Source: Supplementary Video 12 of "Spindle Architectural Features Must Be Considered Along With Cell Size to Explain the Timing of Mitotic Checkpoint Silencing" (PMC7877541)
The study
The authors made tetraploid (4N) clones from human DLD-1 colorectal cancer cells and RPE-1 cells by blocking cytokinesis with dihydrocytochalasin B and growing up single cells. They ask how cell size and spindle geometry relate to the timing of mitosis and the spindle assembly checkpoint.

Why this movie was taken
It is one of a set with one example cell each from parental DLD-1 and four 4N clones; this one is clone S1, with no drug during filming. Live phase contrast, 20x objective, single panel, no fluorescent markers. One image every 3 min, 110 frames, played at 10 fps. The clock printed at lower left runs from -66 to 261 min; its zero was set by the authors at an event in the followed cell. Yellow arrowheads in the opening and closing frames mark the cell or cells of interest. Scale bar 25 µm.

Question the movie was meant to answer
How does a cell of this clone go through mitosis, and how long do the visible stages take?

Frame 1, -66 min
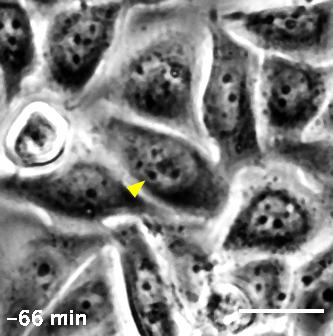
The followed cell is a tetraploid descendant of a DLD-1 colorectal cancer cell, carrying about twice the parental chromosomes, and it is still in interphase. It lies flat and elongated among its epithelial neighbours, and its large oval nucleus holds several dense nucleoli, so ribosome production has not yet been dismantled for division. Because its nuclear envelope appears intact and the clock reads well before zero, which the authors set at cell rounding, it is probably in G2, although phase contrast cannot show DNA replication or early chromosome condensation.

In animal cells generally, Cdk1-cyclin B drives entry into mitosis: nucleoli disperse, the envelope breaks down, and adhesions loosen as cortical actomyosin tension and osmotic pressure round the cell up. The spindle then captures the chromosomes, and unattached kinetochores keep the anaphase-promoting complex inhibited until all are attached. A 4N cell has more kinetochores to attach. Newly made 4N DLD-1 cells also carry extra centrosomes and often divide in more than two directions, but a large fraction of the 4N cells remaining 12 days later have lost them [PMC7250578], so a long-grown clone is more likely to build a bipolar spindle, inside a larger cell. This undrugged movie gives one example of the route and duration of such a mitosis.

Most neighbours are also spread interphase cells with visible nucleoli. One nearby cell is rounded and highly refractile with irregular contents; it could be mitotic or dying, and this frame alone cannot decide.

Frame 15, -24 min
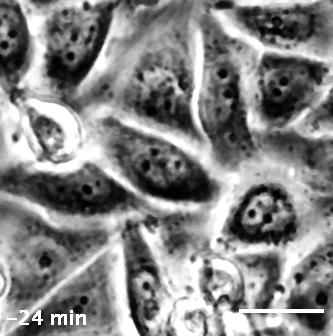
The followed cell is still in interphase 42 min later. Its dense nucleoli persist inside an apparently intact nucleus, so the nucleolar dispersal and envelope breakdown that would mark commitment to mitosis have not happened. Its body has become somewhat narrower and darker, with crisper margins, which suggests that it is thickening and drawing in its thin edges. This could be the start of adhesion loosening before rounding, but ordinary shape change in a crowded, motile layer would look the same. With Cdk1-cyclin B presumably still below its switch point, late G2 remains the best guess.

The refractile neighbour changes from round to tapered and has not divided. No metaphase plate can be made out inside its bright rim, but the rim could hide one, so it is still either a mitotic cell or a poorly attached or dying one. The neighbour on the other side keeps its nucleoli while its granular organelles gather more tightly around the nucleus, leaving a thin, clear peripheral lamella, so it too remains in interphase.

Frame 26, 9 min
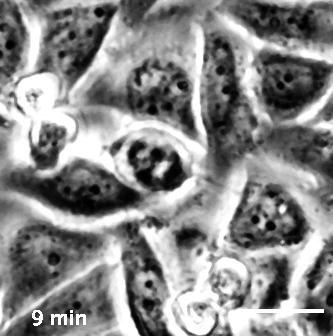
The followed cell has entered mitosis: it pulls in both tapered ends and rounds up. The change is abrupt. The cell is still about 38 µm long at -6 min, about 32 µm at 0 and compact by 9 min, with a small remnant of its former extension on one side. Its separate nucleoli, still recognisable at -6 min, give way by 3–9 min to coarse dark masses around clear patches. The authors set zero at rounding, not at nuclear envelope breakdown, which phase contrast does not show directly; in HeLa cells rounding begins about 6 min before breakdown [PMC3763371], so here the envelope probably opens within minutes of zero. Condensed chromosomes cannot be cleanly separated from crowded organelles, and no metaphase plate is visible yet, so prometaphase is the likely stage. Cdk1-cyclin B has presumably switched on, raising cortical tension and weakening adhesions while the spindle begins capturing chromosomes. The drawn-in shape at -24 min was at most a prelude.

The refractile neighbour has probably divided. It is one rounded body at -15 min and two at -12 min, each soon with its own bright rim, a split within one frame that fits cytokinesis of a rounded mitotic cell. Fragmentation of a dying cell is still possible until the products show nuclei.

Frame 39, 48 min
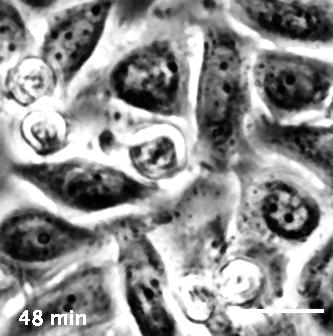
The followed cell probably reaches metaphase and waits there. From about 18–27 min a dark bar lies across it with a paler zone on each side, and a bar is still present at 48 min, as expected of chromosomes gathered on a plate between two organelle-poor half-spindles. The bar becomes shorter and less distinct around 42–48 min, so the plate may be turning or not every chromosome may be aligned; without a DNA marker the prometaphase–metaphase boundary is approximate. The cell finishes rounding by about 30 min, shrinking from about 38 µm long to a sphere roughly 15 µm across, consistent with cortical actomyosin and osmotic pressure lifting it off the substrate. Its old extension stays behind as a small dark body, probably cytoplasm stranded at a persistent adhesion. With no separating chromosome masses and no furrow 48 min after rounding, the checkpoint is probably still restraining the APC/C, perhaps because a few kinetochores lack proper attachment, which this movie cannot show.

The spread neighbour beside it contracts and darkens from about 42 min, perhaps approaching mitosis. The two refractile bodies remain round, and one loses its adherent foot; new daughters that are slow to respread and damaged cells would look alike at this point.

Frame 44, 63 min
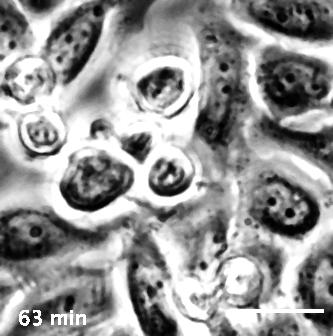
The followed cell has satisfied its checkpoint and divided. At 54 min it still has a single dark bar, roughly perpendicular to the later division axis, which is probably the metaphase plate. By 57 min that bar has become two, about 7 µm apart inside a cell that is still nearly round; at 60 min the cell is oval and the dark masses lie about 10 µm apart; by 63 min it is two separate-looking bodies. Anaphase therefore probably began between 54 and 57 min after rounding: a long wait at the plate, then chromosome separation and cleavage within about three frames. APC/C has presumably destroyed securin and cyclin B, freeing sister chromatids and letting RhoA-driven actomyosin close the furrow. Two bars and two products favour a bipolar division. One product looks small and wedge-shaped, but its halo and focus make true size asymmetry uncertain; a thin midbody bridge could still persist.

The neighbour above rounds abruptly between 54 and 57 min, leaving a short tether, so it has probably entered mitosis. The tapered neighbour below also contracts and loses its distinct nucleoli by 60–63 min, perhaps following.

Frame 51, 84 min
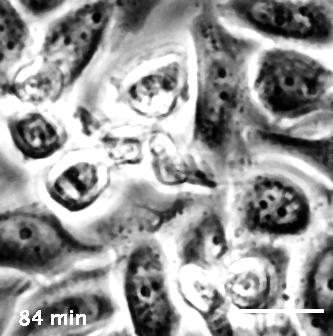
The two daughters are leaving mitosis and starting to reattach. The rounder one turns angular by about 69 min, then flattens and pushes out a dark, pointed foot along the substrate by 84 min. The wedge-shaped sister broadens into a thin, irregular body from about 72 min. Respreading starts within about 12–18 min of anaphase, as expected when cyclin B loss and phosphatase activity relax the mitotic cortex and let integrin adhesions and Rac-driven protrusion return. Neither shows a clear nucleus or nucleoli yet, so envelope and nucleolar rebuilding cannot be judged. The sisters still look unequal, but their different degrees of flattening prevent a volume comparison. No midbody bridge can be resolved, so abscission remains unknown.

The neighbour below has now rounded fully, and its coarse contents have gathered into a dark central band by 78–84 min, probably a metaphase plate, which supports the earlier guess that it was entering mitosis. The neighbour above stays drawn in with no furrow; its dark contents lie in about three separate clumps by 72–78 min rather than one bar, so it is probably still in mitosis without an ordinary plate.

One of the two refractile bodies loses its bright rim and darkens by 81–84 min, so it is starting to flatten, which favours a daughter of a real division over a dying cell.

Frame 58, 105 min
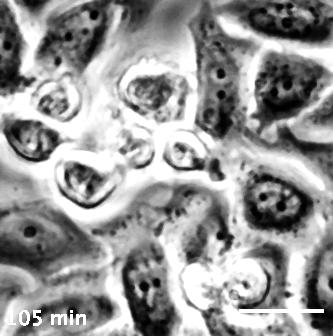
The daughters have not kept flattening: about 50 min after anaphase, both have drawn back into compact, refractile bodies. The one with the pointed foot gathers its contents into an oval by about 96 min, and its foot shortens into a dark knob by 105 min. Its sister stretches toward a dark attached tip through 102 min, then retracts. My earlier note overstated their reattachment. Probably cortical contraction is outpacing new adhesion, in a crowded spot or in poorly fit daughters; neither shows a clear nucleus with nucleoli, and rounding alone does not show death or a second mitosis.

The neighbour above rounds further, then its margin becomes ruffled or blebbed around 99–102 min; by 105 min it has a broad, angular side lobe. Blebbing and asymmetric spreading can accompany mitotic exit, but I see no separated chromosome masses or furrow. The neighbour below keeps one dark central bar to 102 min, and at 105 min the bar begins to look double, so its anaphase may be starting.

One refractile body is now a flat, dark cell with a pointed edge and nucleolus-like spots from about 93 min. It is evidently viable, which makes the split near -12 min a true division whose daughter took over 1.5 h to respread.

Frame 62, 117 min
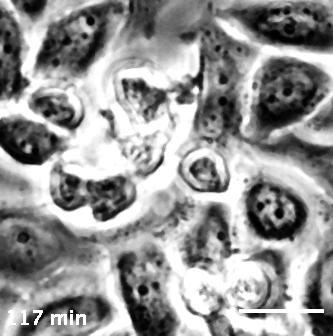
The neighbour below is now completing the mitosis it entered around the followed cell's division. Its dark central bar has become two bars about 6 µm apart by 108 min, so anaphase probably began at 102–108 min. The contents form a wide, arched mass by 111–114 min, and by 117 min a deep cleft separates two dark, lobed bodies, so a RhoA-driven furrow has probably closed within a single frame interval. It reached anaphase about 45 min after it lost its nucleoli, somewhat sooner than the followed cell did after rounding. The lower bulge on one body is probably a bleb, although a third product cannot be excluded.

The foot-bearing daughter of the followed cell draws its dark knob back in by 114 min. The daughter is compact around a central oval that could be a re-forming nucleus. Its sister stays refractile and irregular, with no respreading.

The neighbour above loses its smooth outline, putting out a pale lobe and leaving a dark fragment against the adjacent spread cell. Disordered or multipolar cytokinesis, or death, could each explain this. The second body of the refractile pair, round until now, begins to lose its bright rim and shows dark spots by 117 min, so it too is probably flattening.

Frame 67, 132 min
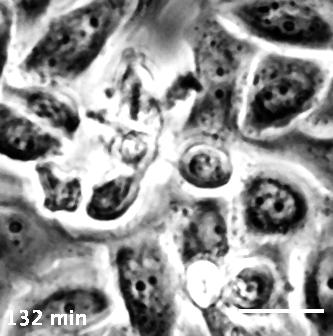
The neighbour below now leaves mitosis as two daughters. They pull apart by 120 min, about one frame after the cleft deepened, and stay rough and lobed to 126 min, consistent with blebbing while the cortex relaxes. By 129–132 min one has become angular, with a corner reaching toward the spread cell above it, while the other has smoothed into an oval with a thin pale edge. The earlier bulge was taken back in rather than pinched off, so a third product is now unlikely.

The compact daughter of the followed cell loses some refractility and becomes a smooth oval around a clearer, spotted interior, which suggests a rebuilding nucleus and early flattening. Its sister shrinks to a small bright body and may be detaching or dying.

The neighbour above narrows to a dark strip, and the fragment beside it now appears separate, which fits failed or multipolar division, or death. The second of the two refractile bodies darkens, flattens and shows nucleolus-like spots by about 129 min, some 2.3 h after the pair separated, so both products of that division have now respread.

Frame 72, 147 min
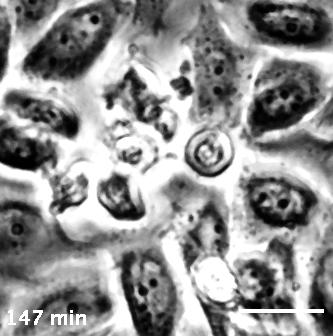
The two divisions and their neighbours are diverging in how well they recover. The followed cell's compact daughter has not flattened as I suggested: its oval outline becomes nearly circular by 141 min and stays so, with ring-like contents that could be a nucleus but show no definite nucleoli. About 90 min after anaphase, weak adhesion is probably holding it round. Its sister remains a small refractile body with vesicle-like material beside it, favouring damage or death, though detachment alone is possible.

The lower neighbour's daughters also stall. One keeps an arm reaching the adjacent spread cell, then becomes ragged and narrower by 144–147 min; the other loses its thin pale edge and turns angular, so early spreading is not yet stable.

The upper neighbour's strip broadens into clumped lobes while its separate fragment shrinks and splits in two, strengthening a reading of fragmentation and probable death after an abnormal mitosis. By contrast, both formerly refractile cells now lie flat with dark, nucleolus-like spots. They stayed round for roughly 1.5 to 2.3 h after separating and still recovered, so a long round phase in the followed cell's daughters need not mean they are dying.

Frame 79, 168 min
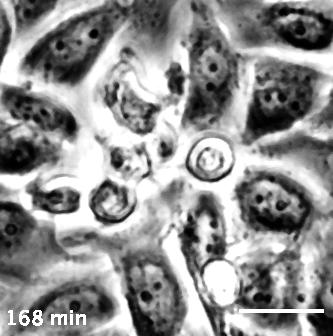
The upper neighbour is recovering some order, so my reading of progressive fragmentation and death looks premature. Its clumped lobes draw together from about 156 min, and by 165–168 min it is a broad, finely granular body with a thin edge, as if it were respreading. The two small pieces beside it again look like one elongated body, and a small oval body has separated on its other side. Three unequal products would fit a multipolar division. Extra centrosomes make such divisions common in newly formed 4N cells, but many established 4N DLD-1 cells have lost them [PMC7250578], so blebbing and partial fragmentation are at least as likely, and the oval's origin is uncertain.

The followed cell's compact daughter stays round about 110 min after anaphase; its inner ring is probably a nucleus, but no nucleoli are clear. From about 153–162 min a fine thread runs from it toward its sister, which could be a persistent midbody bridge or a retraction fibre. The sister loses the adjoining vesicle-like material, by reabsorption or detachment, and becomes angular with one dark patch, so its fate remains open.

The lower neighbour's daughters diverge: one flattens into an oblong with an attached corner, while the other rounds up by 156–162 min, probably held by weak adhesion.

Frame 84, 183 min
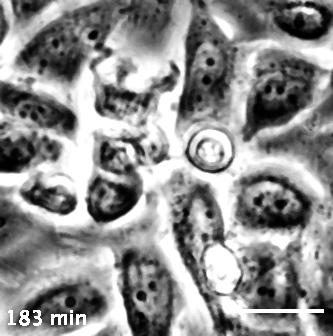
Mitotic exit is now producing firmer reattachment in some daughters. The lower neighbour's rounded daughter, which I thought weakly held, loses its bright rim from about 171 min and becomes a broad, dark wedge around a paler, probably nuclear area, consistent with renewed adhesion. Its sister briefly rounds at 174–177 min, then tapers again, so its grip remains unstable.

The followed cell's angular daughter also darkens and broadens by 174 min, weakening the death reading. Its round sister barely changes about two hours after anaphase, and the fine thread still runs from it toward the other daughter and the adjoining oval body. A midbody bridge and a retraction fibre remain equally possible, so abscission stays unresolved.

The upper neighbour contracts by 177 min, then extends arms toward the flanking pieces, which now appear connected to it. This weakens my suggestion of three separate products. The oval body swells, pales and presses against the angular daughter; its parentage is still uncertain.

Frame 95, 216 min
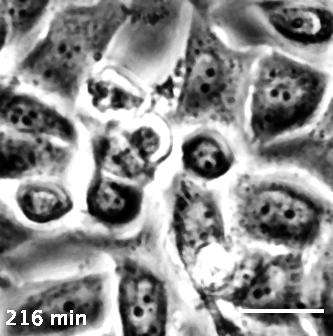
The followed cell's daughters are rebuilding interphase nuclei. The angular daughter shows a round nucleus with several nucleolus-like spots at 186–201 min. The long-round daughter loses its bright rim from about 189 min, shows separate spots by 192–195 min, and is a dark, lower body by 204 min that keeps them at 216 min. Nucleolar reassembly and firmer attachment thus become visible in both a little over 2 h after anaphase. The thread from the round daughter ends at 195–198 min in a dark tapered tip on the oval body, and is gone by 204 min; this could be abscission or a snapped retraction fibre.

The upper neighbour withdraws its arms, contracts to a compact ring at 198 min, and at 201–204 min gives way to two bodies: one stays in its place and becomes lumpy, while a compact dark body lies against the angular daughter within a clear, curved shell. A very late cleavage or fragmentation would both explain this. The compact body is probably a part of the upper neighbour, although the oval body vanishes at the same moment and may have contributed, and a bleb of the daughter cannot be excluded. The piece beside the upper neighbour breaks into granules, so my recovery reading now looks doubtful.

The lower neighbour's wedge-shaped daughter gains nucleolus-like spots, while its sister rounds again by 204–210 min, then darkens.

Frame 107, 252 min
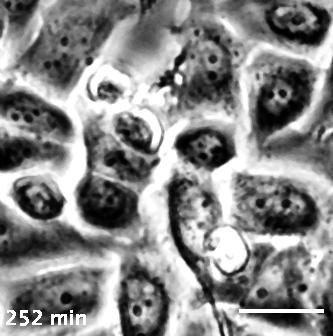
The followed cell's formerly long-round daughter keeps settling into interphase: about 3 h after anaphase it is broader and more angular, with a thin pale edge and several nucleolus-like spots still separate. The lower neighbour's wedge-shaped daughter widens by 222–228 min and stays spread against the cell above it. Its sister shows similar spots from 222 to 240 min, but by 252 min is compact with a pale side lobe, so its adhesion is still weak.

The followed cell's angular daughter remains ambiguous. The compact body beside it enlarges into a mottled oval from about 234 min, as its clear shell narrows to a crescent and a bright boundary separates it from the daughter. That weakens the bleb reading and favours a distinct cell or fragment, probably from the upper neighbour, pressed against or partly enclosed by the daughter. The daughter's earlier nucleolus-like spots are replaced by a dark irregular mass with no clear nuclear edge, so its recovery is less certain than it looked.

The part of the upper neighbour that stayed in place shrinks abruptly between 246 and 252 min to a small body in a clear shell, strengthening the death reading for that part.

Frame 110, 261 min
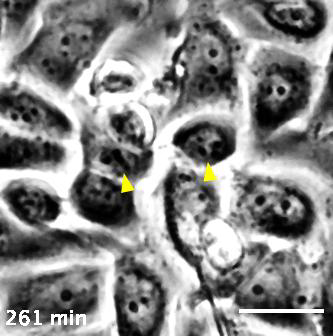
The followed cell has ended as two interphase-like daughters, about 3.4 h after anaphase. The authors' arrowheads return on the foot-bearing daughter and its angular sister, supporting a bipolar outcome. The first keeps several nucleoli inside a paler nucleus while one edge stays thin and spread. In the angular sister, the dark mass now reads as a round body beside a bar-shaped one, probably large or fusing nucleoli; this makes my doubt about its recovery look too strong, although its nuclear boundary is still unclear. The mottled oval and its clear crescent remain pressed against it, unresolved.

The lower neighbour's compact daughter loses much of its pale lobe, broadens and shows spots again, with a fine strand toward its sister that could be a bridge or retraction fibre. The small part of the upper neighbour left in place changes shape within its shell without respreading, consistent with death of that part.

For this cell, rounding took minutes, the wait from rounding to anaphase nearly an hour, most of it with a plate-like bar, separation into two bodies two or three frames, and visible nuclear recovery hours.

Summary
A tetraploid DLD-1 descendant completes a probably bipolar mitosis. From -66 to about -6 min it stays in interphase, with a nucleus and nucleoli. Around the authors' zero, which they set at rounding, it loses its nucleoli and shortens from about 38 µm, compact by 9 min and spherical by about 30 min; Cdk1-cyclin B presumably drives this by dismantling the nucleus and raising cortical tension. A plate-like dark bar appears by about 18–27 min and a bar is still there at 54 min, so most of the wait is probably metaphase, with the checkpoint presumably restraining APC/C. The bar becomes two by 57 min, and two bodies are present by 63 min, as expected once securin and cyclin B are destroyed and a furrow closes.

Mitotic exit is slower and uneven. The daughters partly spread by 84 min and retract by 105 min. Both show nucleolus-like spots by about 186–195 min, one of them after staying round until about 189 min. Both look interphase-like at 261 min. The refractile neighbour divides near -12 min and its daughters flatten only by about 93 and 129 min. The lower neighbour enters anaphase at 102–108 min and is two bodies by 117 min. The upper neighbour rounds at 57 min, becomes disordered, and gives two bodies at 201–204 min; the part left in place probably dies.

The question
The movie answers this well for one cell: interphase (-66 min), rounding (about 0 to 9 min), probable plate (from about 18–27 min), anaphase (54–57 min), two bodies (63 min), with the arrowheads marking two daughters at 261 min. Rounding to anaphase takes about 55 min, separation into two bodies two or three 3-min frames, and nuclear recovery over two hours. Envelope breakdown is not visible, so the time from breakdown to anaphase is only probably a little shorter, and the start of metaphase is approximate. Abscission is unresolved. The parental example filmed the same way is two cells 36 min after rounding, but one cell each, without spindle marker or drug, cannot show whether tetraploidy lengthens mitosis or how the checkpoint contributes.

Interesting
First, the followed cell's daughters retract after initial spreading, and one stays round for about 2.2 h after anaphase. Two neighbouring divisions here also respread slowly, whereas the parental example's daughters flatten within about half an hour. Weak adhesion, crowding or chromosome imbalance could explain this. The behaviour is clear, the cause is not. Compare respreading times in parental and 4N cells at matched densities, with paxillin and histone reporters.

Second, the upper neighbour keeps its dark contents in separate clumps rather than one plate, becomes lobed from about 99 min without a clear furrow, and splits only at 201–204 min. Multipolar or failed division is plausible but of low confidence, especially since many established 4N DLD-1 cells have lost their extra centrosomes [PMC7250578]; death of the part left in place, small by 252 min, is of moderate confidence. Centrin and histone imaging with a caspase reporter would test it.

Third, a compact body, probably from that split, sits in a clear shell beside the angular daughter from 204 min and is still pressed against it at 261 min. It could be a separate cell, or a partly engulfed cell or fragment, as in entosis or clearance of debris, but confidence is low. Membrane labelling with confocal stacks would show enclosure, and lineage tracking its origin.

